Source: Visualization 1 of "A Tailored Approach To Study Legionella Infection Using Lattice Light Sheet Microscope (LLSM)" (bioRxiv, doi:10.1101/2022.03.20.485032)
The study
The authors build a modified lattice light sheet microscope and a workflow for filming mouse macrophage-like RAW264.7 cells, with or without Legionella pneumophila, embedded in collagen on coated coverslips, and measure cell shape and migration.

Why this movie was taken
It is part of a check of cell condition on the microscope stage (37 °C, humidity and CO2 control), with one sample kept there for up to 22.5 h. The macrophages are engineered to express mCherry throughout the cytosol, shown in grey; the frame label "561" probably means 561 nm excitation. The paper does not say whether this sample was infected; it is probably uninfected. Three time-lapse blocks, named in red, play in sequence. Blocks 1 and 2 show the same field, about 5 h apart; block 3 shows a different area later. The elapsed clock is not continuous across blocks, so use the printed date and time (6:59:56 PM to 3:34:28 PM the next day). A block 3 label suggests 5 min intervals there. Whether frames are projections or single planes is not stated. Scale bar 8 µm.

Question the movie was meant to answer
How do the cells look and behave during many hours of imaging on this microscope?

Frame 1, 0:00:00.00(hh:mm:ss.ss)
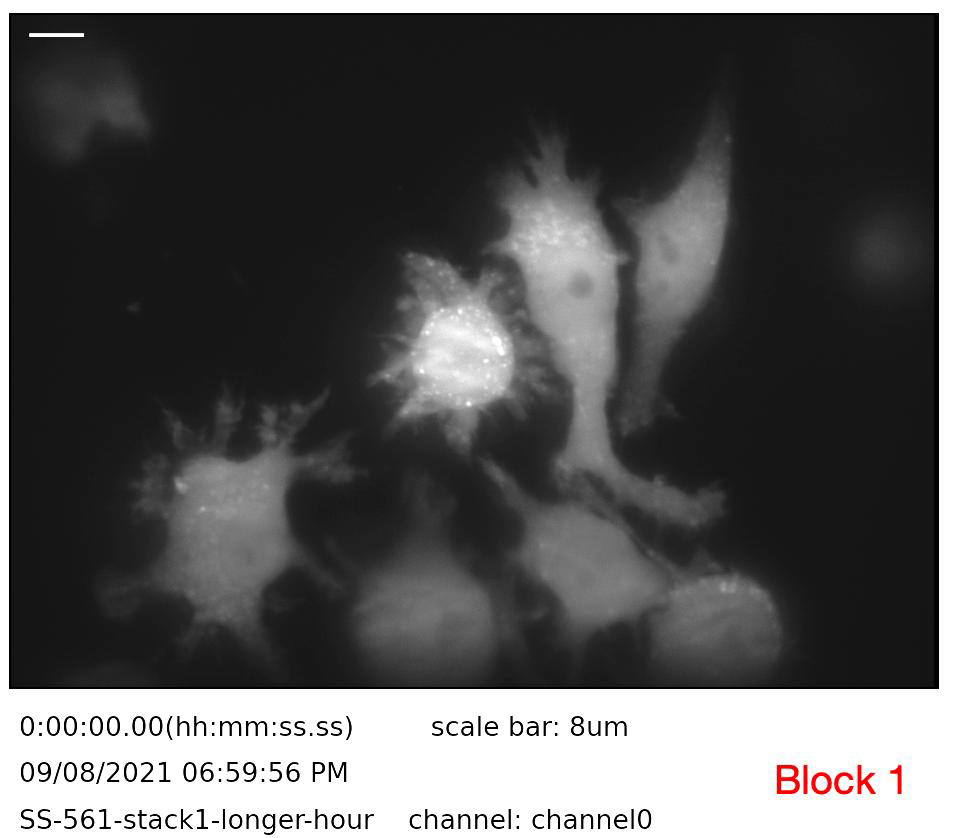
These are RAW264.7 macrophages, motile phagocytes that probe their surroundings with actin-driven ruffles and spikes, grip the collagen and coverslip through adhesions, and use myosin contraction to pull the cell body along. Cytosolic mCherry fills each cell, so it reports shape and local thickness but not actin itself. The experiment asks whether the cells keep this behaviour through many hours of imaging.

At the start the cells look adherent and intact, with smooth bodies and no obvious fragmentation, though one frame cannot show movement. Their shapes differ widely. The central elongated cell, roughly 60 µm long, has a broad, fringed end and a narrow stalk that bends into a foot, suggesting polarity; which end leads is still unknown. Its neighbour is spindle-shaped, while the cell at lower left extends branched protrusions around its body. The brightest cell has a compact body about 15 µm across, ringed by protrusions. It may be thicker, express more mCherry, or be rounding up, perhaps for division.

Bright puncta in several cells are probably lysosomes or related compartments, since mCherry is known to resist acid and proteolysis. The round dark spots in the two elongated cells are probably nucleoli that exclude mCherry within a nucleus it has entered, though vacuoles remain possible.

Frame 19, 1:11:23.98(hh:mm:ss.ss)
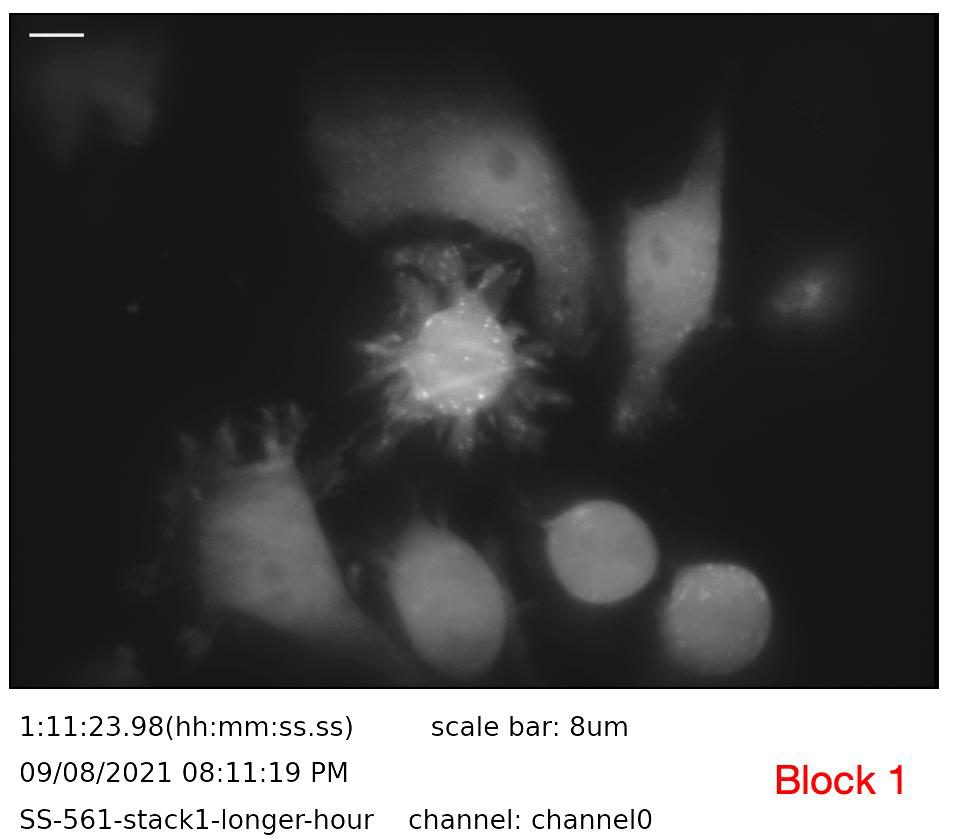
The central macrophage has broken from its elongated shape into directed crawling, which identifies the fringed end as its front. That end widens into a ruffle by about 22 min, then spreads within the next 16 min as a broad lamella, probably driven by Arp2/3-branched actin. The nucleus hardly moves at first, then advances fastest as the lamella expands, covering about 20 µm overall. The trailing foot releases and shortens as the body moves, consistent with myosin contraction and adhesion turnover. The cell curves around the bright neighbour, but whether contact steers it is unclear.

That neighbour stays put, remodelling its protrusions for over an hour without dividing, which makes mitotic rounding less likely. The lower-left cell loses many branches and becomes more tapered.

Late in the interval, three lower cells round up one after another. A spread cell withdraws its extensions from about 0:49 and is a smooth sphere about 16 µm across by 1:00. The pear-shaped cell to its left draws in its neck from about 0:49 and becomes oval. The granular cell to its right, dome-shaped until 1:06, is a sharp sphere by 1:11, although a focus change may add to that. Mitotic entry or loss of adhesion, including light stress, could explain this; none shows division or blebbing yet.

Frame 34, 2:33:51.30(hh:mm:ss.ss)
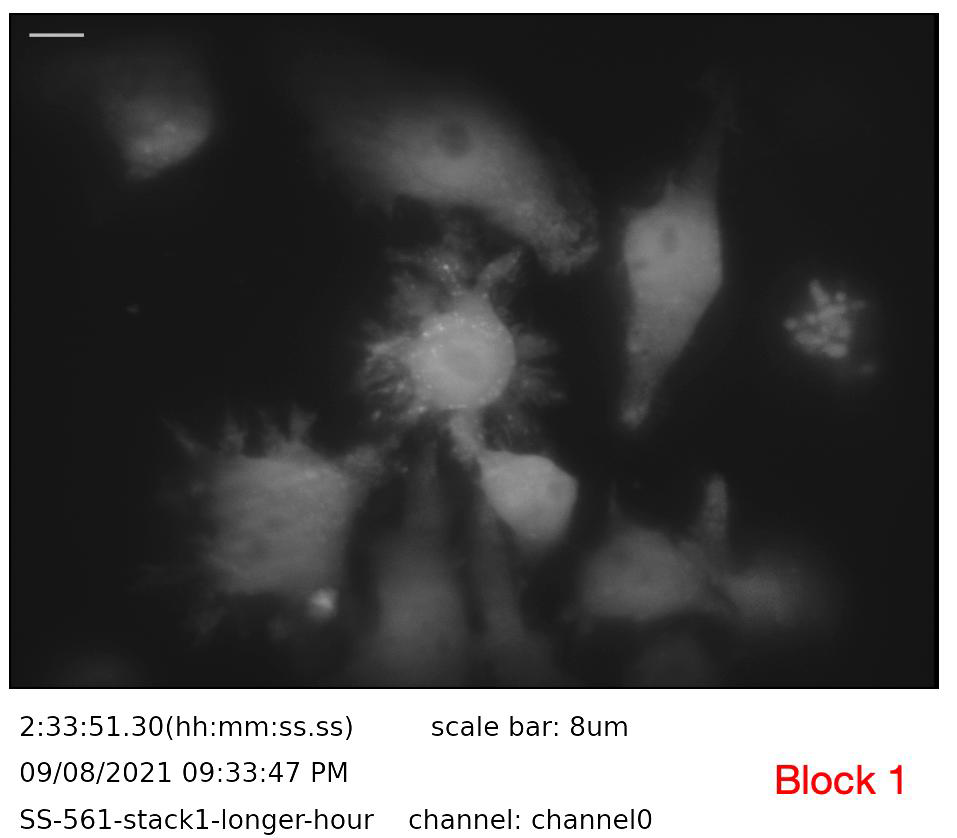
Three of the rounded lower cells probably divide, which favours mitotic rounding over loss of adhesion. The smooth sphere is still single at 1:22 and has become two smaller cells by 1:28, lying on either side of its former position; both ruffle and flatten, as daughters do when they rebuild adhesions. The oval cell to its left turns lumpy and pinched at 1:17 and is two bodies by 1:22, as in cytokinesis with cortical blebbing, although overlap with another cell could look similar. The right-hand sphere lasts until 1:39, is oval by 1:44, and by 1:50 is a smaller round cell above a dimmer one, probably its sister.

The upper daughter sends a process to the compact bright macrophage and keeps contact from about 1:55 onward. The lower-left cell and an elongated neighbour also reach it. They might be following a secreted cue, but crowding or random exploration would look similar.

The central macrophage has slowed: its nucleus advances only about 8 µm, while its rear retracts by roughly 12 µm. The bright cell stays anchored, still remodelling its protrusions. A small isolated cell at the right, elongated until about 2:17, is a cluster of round lobes from 2:23 onward; it may be blebbing, ruffling or cut at a new focal level. Spreading, probable divisions and motility argue against general light damage so far.

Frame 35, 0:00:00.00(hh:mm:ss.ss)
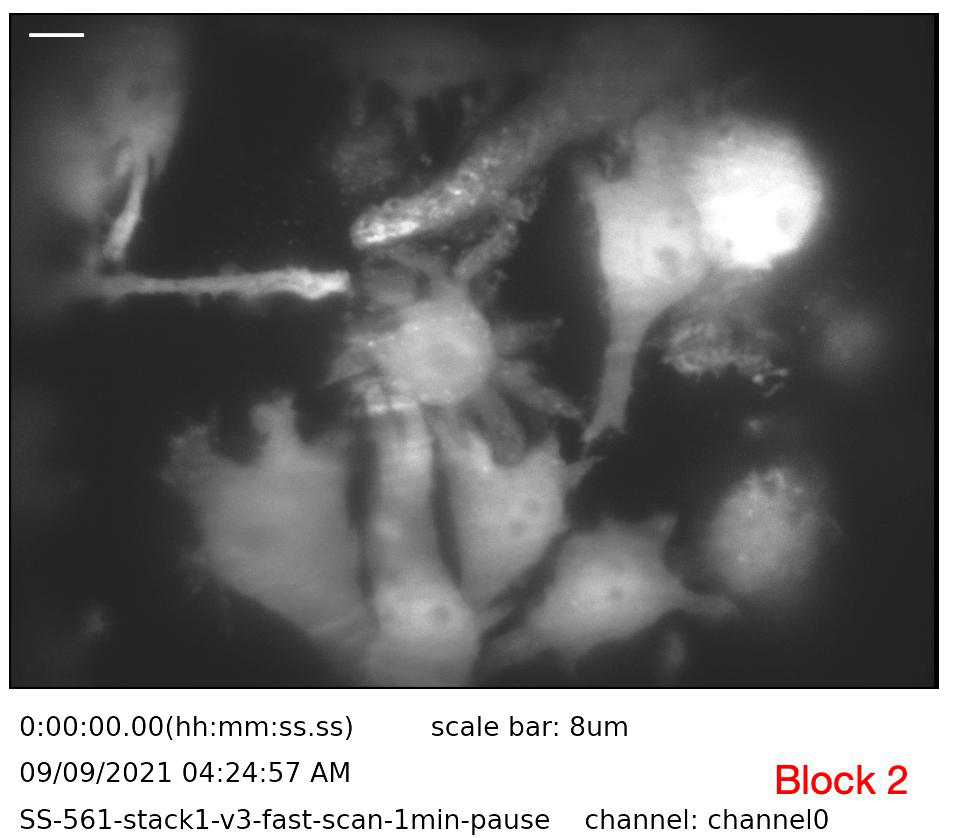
The rosette around the compact central cell has persisted through an unfilmed stretch (printed times are nearly 7 h apart) and gained members, though the order of events and some identities are lost. The compact cell, if it is the same one, remains anchored and about as wide as before, but its fine fringe has become fewer, broader arms. Three neighbours below reach it, as before the gap, now with wider fronts. New are a thin process nearly 40 µm long that extends toward it from the left, and a thick, granular one ending just above it. A secreted cue or adhesion could hold them there, but crowding or chance remains possible, since their approach was not filmed; engulfment is not visible.

The crawling macrophage can no longer be identified with confidence. Several spread cells show probable nucleoli, fitting interphase, and a very bright rounded cell abuts the probable spindle cell. The general brightening includes the background, so it probably reflects changed acquisition or display, not more mCherry. After over nine hours on stage, most cells still look adherent and protrusive.

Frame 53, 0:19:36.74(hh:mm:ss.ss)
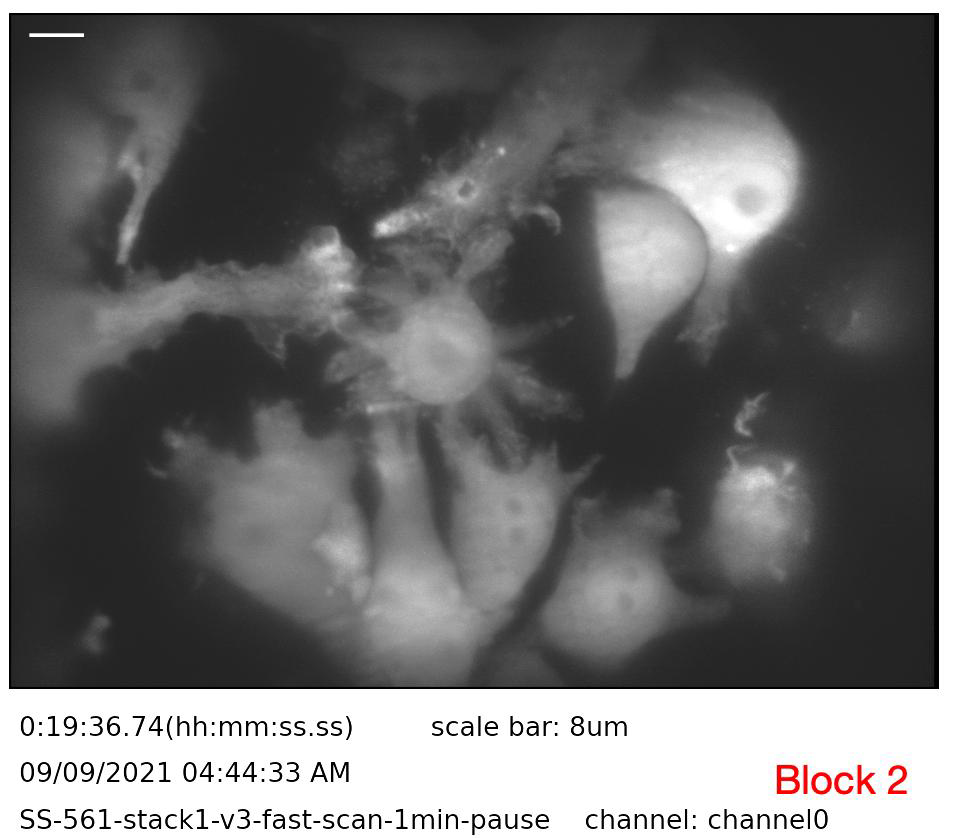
The neighbour wrapped by the very bright macrophage loosens its hold abruptly. Its tail stays attached for about 15 min, then shortens by 8–9 µm within the next 4.5 min, which suggests sudden adhesion release under myosin tension. The body becomes smooth and sharply bounded, and its nucleolus-like spot fades. Early mitotic rounding could explain both, but so could rear release during migration, with the spot shifting out of focus. The bright cell spreads up behind it, gathering a broad lower ruffle into a narrow, probably trailing, stalk. Its clear nucleolus-like spot argues against mitosis there.

The thin left-hand process proves to be a leading arm: its tip ruffles first, then the arm thickens and a broad cell body follows, while the tip holds at the rosette. It briefly meets the granular process above, which then draws back slightly. Round, mCherry-excluding compartments in that process are probably macropinosomes or other vacuoles. The compact central cell remains anchored.

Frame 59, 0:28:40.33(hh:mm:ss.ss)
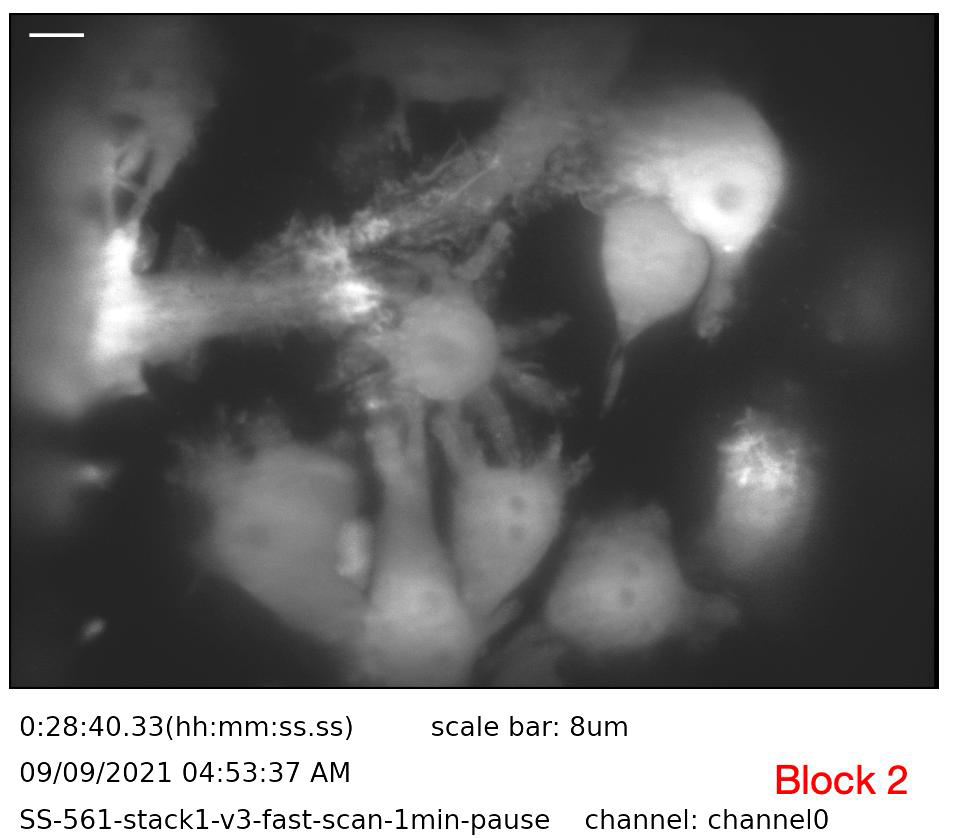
The left-hand macrophage now seems to load its leading arm in two steps. Its ruffle first gathers into a dense pad against the compact cell while the arm behind narrows, as if stretched between tip and body. From about 24 min, the thick, mCherry-rich cell body arrives at the arm's base, sharpening out of a dim blur already lying there, and the arm widens with lengthwise streaks. Actomyosin contraction probably draws the body forward against the anchored tip. Some of the sudden brightness may come from the body entering the illuminated layer, and a dorsal ruffle could also thicken the base. The granular process renews contact with the arm's tip by about 23 min and keeps it.

The released neighbour rounds further within 1.5 min, leaving a thin tail that resembles a retraction fibre. No nucleolus-like spot returns, so mitotic rounding gains support, but no division is visible. The very bright macrophage advances its nucleus only 2–3 µm as its stalk narrows and shortens, supporting that end as its rear. The compact cell remains anchored.

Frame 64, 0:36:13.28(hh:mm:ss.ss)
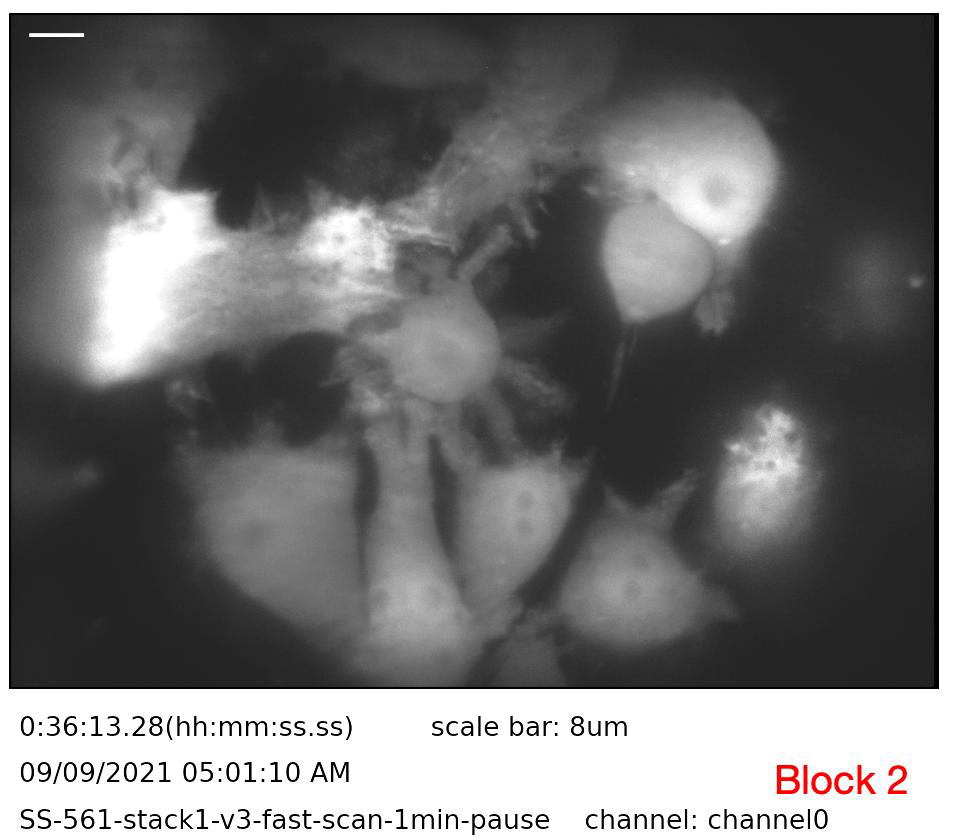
The left-hand macrophage is moving its body into the anchored arm, probably by actomyosin contraction. Its dense base advances roughly 8 µm and the arm widens again, while the tip stays near the compact cell. This sustained advance favours arrival of the cell body over the earlier alternative of a passing dorsal ruffle, though the base is now too bright to show internal detail and may still be entering the illuminated layer.

The tip itself reorganises: its compact pad opens by about 32 min into a tall, folded ruffle toward the granular process. From 33 to 35 min round, mCherry-excluding compartments appear in it and at the base's upper edge. Similar ones form in the isolated ruffling cell at right, so these macrophages are probably closing ruffles into macropinosomes, taking up fluid as they move.

The released neighbour loses most of its taper, leaving fine retraction fibres, and still shows no nucleolus-like spot; mitotic rounding gains support, without visible division. The lower-right cell raises two pointed protrusions, while the compact cell stays anchored.

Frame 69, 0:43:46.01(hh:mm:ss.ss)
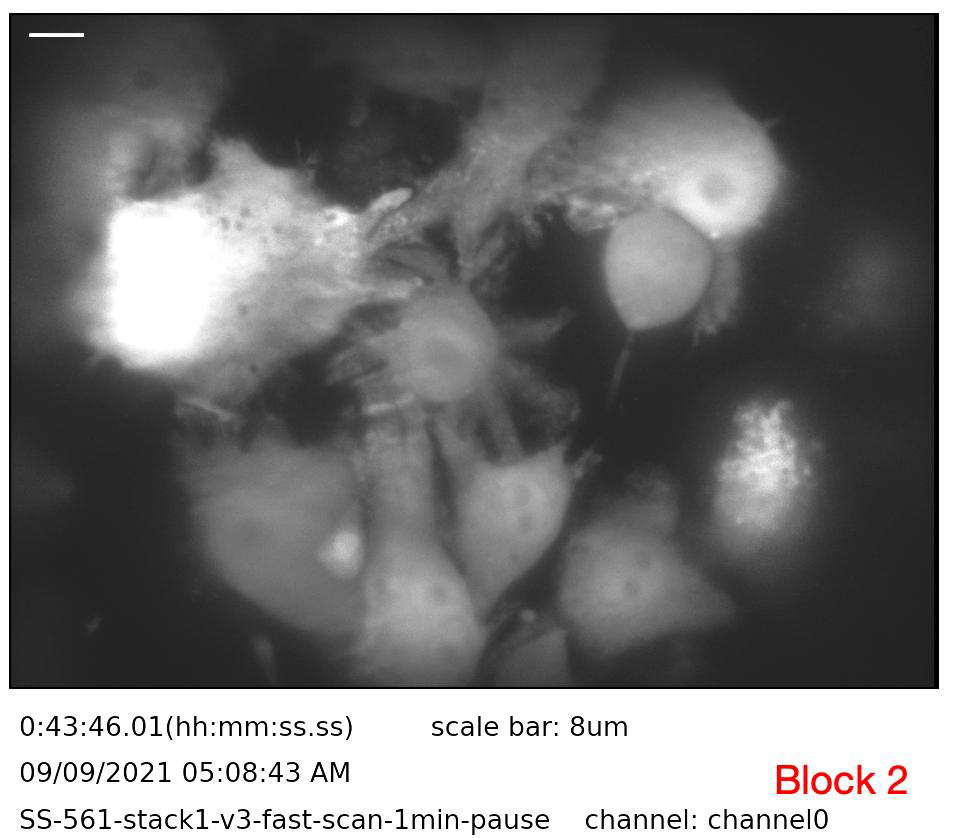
The left-hand macrophage has switched from drawing its body forward to spreading sideways. Its dense base advances little, while the arm opens into a broad sheet, ruffling first along its lower edge at about 38 min and then above by 42 min, probably through branched actin assembly at both flanks. The tip's compact pad disperses into finger-like processes, one lying along the granular process.

The macropinocytosis reading gains support: a round, mCherry-excluding compartment nearly 2 µm wide appears beside the lower ruffle at 39 min. It, or a similar one, then lies progressively deeper toward the cell body and looks smaller by 44 min, as expected for inward transport and shrinkage. More such compartments appear in the upper sheet.

The released neighbour is rounder, keeps its retraction fibre and still shows no division. The lower-right cell replaces its pointed protrusions with a blunt lobe. A bright body returns over the lower-left cell at the end, where a similar one lay until about 29 min; it could be drifting cell debris, and uptake is not shown.

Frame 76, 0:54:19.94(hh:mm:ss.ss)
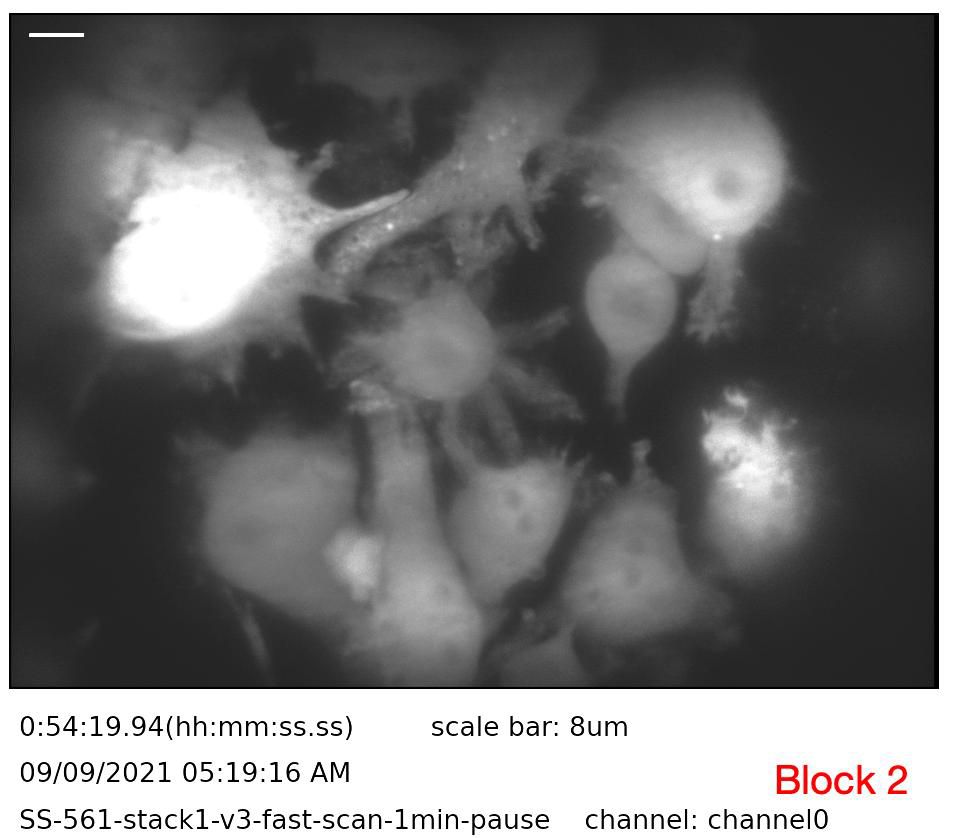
The released neighbour divides, settling the question raised by its rounding: it was in mitosis, roughly half an hour from release to cleavage. It elongates by about 47 min, is furrowed and lobed by 50 min, and forms two rounded bodies by 53 min. A contractile actomyosin ring probably drives the furrow, and the lumpy outline fits the cortical blebbing common in cytokinesis. The lower daughter soon smooths into a teardrop, its tail along the former retraction fibre, which may guide respreading. The upper one stays tucked against the very bright macrophage, and final abscission cannot be resolved.

The left-hand macrophage gives up its hold on the compact cell. Its lower sheet and finger-like tip withdraw, mostly by 50 min, while the dense base shifts several micrometres toward the rosette and a slender spike remains along the granular process. Adhesion turnover with contraction is the likely cause. That process now shows a blunt tip, either extended or simply uncovered. The compact cell stays anchored. Division after more than ten hours on stage argues against severe light damage.

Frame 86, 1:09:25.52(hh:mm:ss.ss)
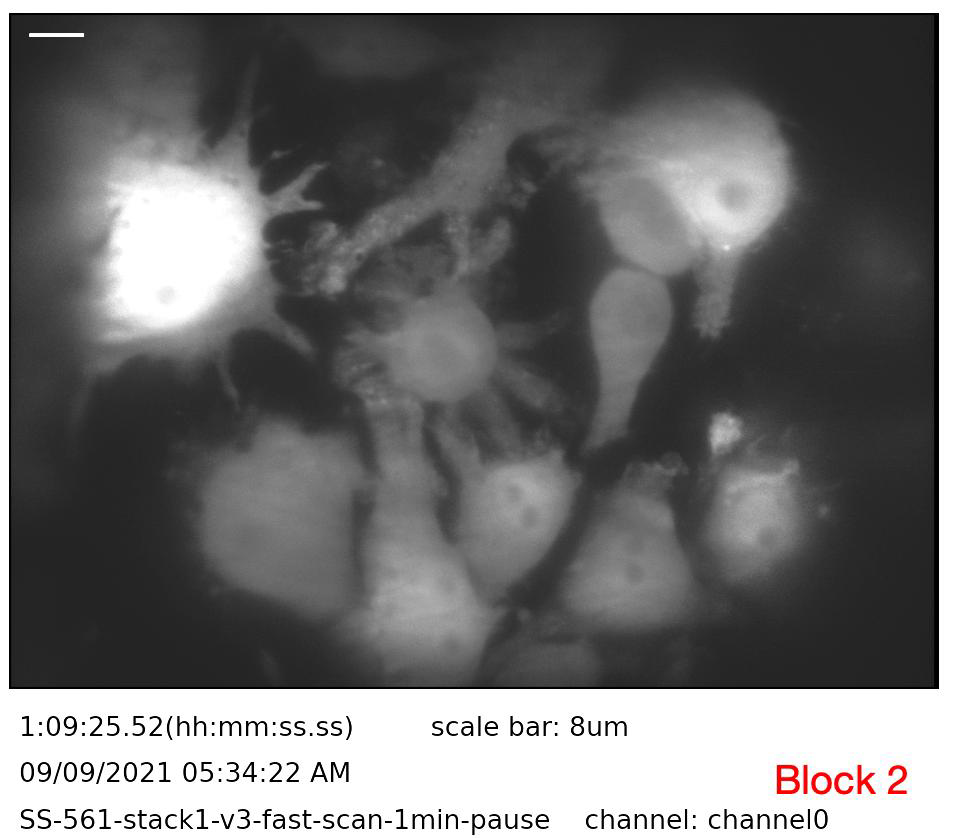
The left-hand macrophage completes its release from the rosette and contracts into a compact body, probably as adhesions detach under myosin tension. Its spike along the granular process lasts until about 1:02, then retracts within a few minutes. The flanking sheets withdraw around points that seem still attached, leaving tapered arms resembling retraction fibres. A nucleolus-like spot becomes clear from about 1:02, arguing against mitotic rounding. The granular process keeps its place, and its exposed tip ruffles.

The lower daughter is respreading: its tail thickens from a thin stalk to a broad foot and reaches about 5 µm farther, toward the lower-right cell. This supports the retraction fibre as a guide. The upper daughter broadens but stays beside the very bright macrophage.

The isolated right-hand cell loses most of its ruffle, leaving a bright clump detached or linked out of focus. The bright body over the lower-left cell breaks up and disappears by 1:02; debris fits, and uptake remains unshown. The compact cell stays anchored.

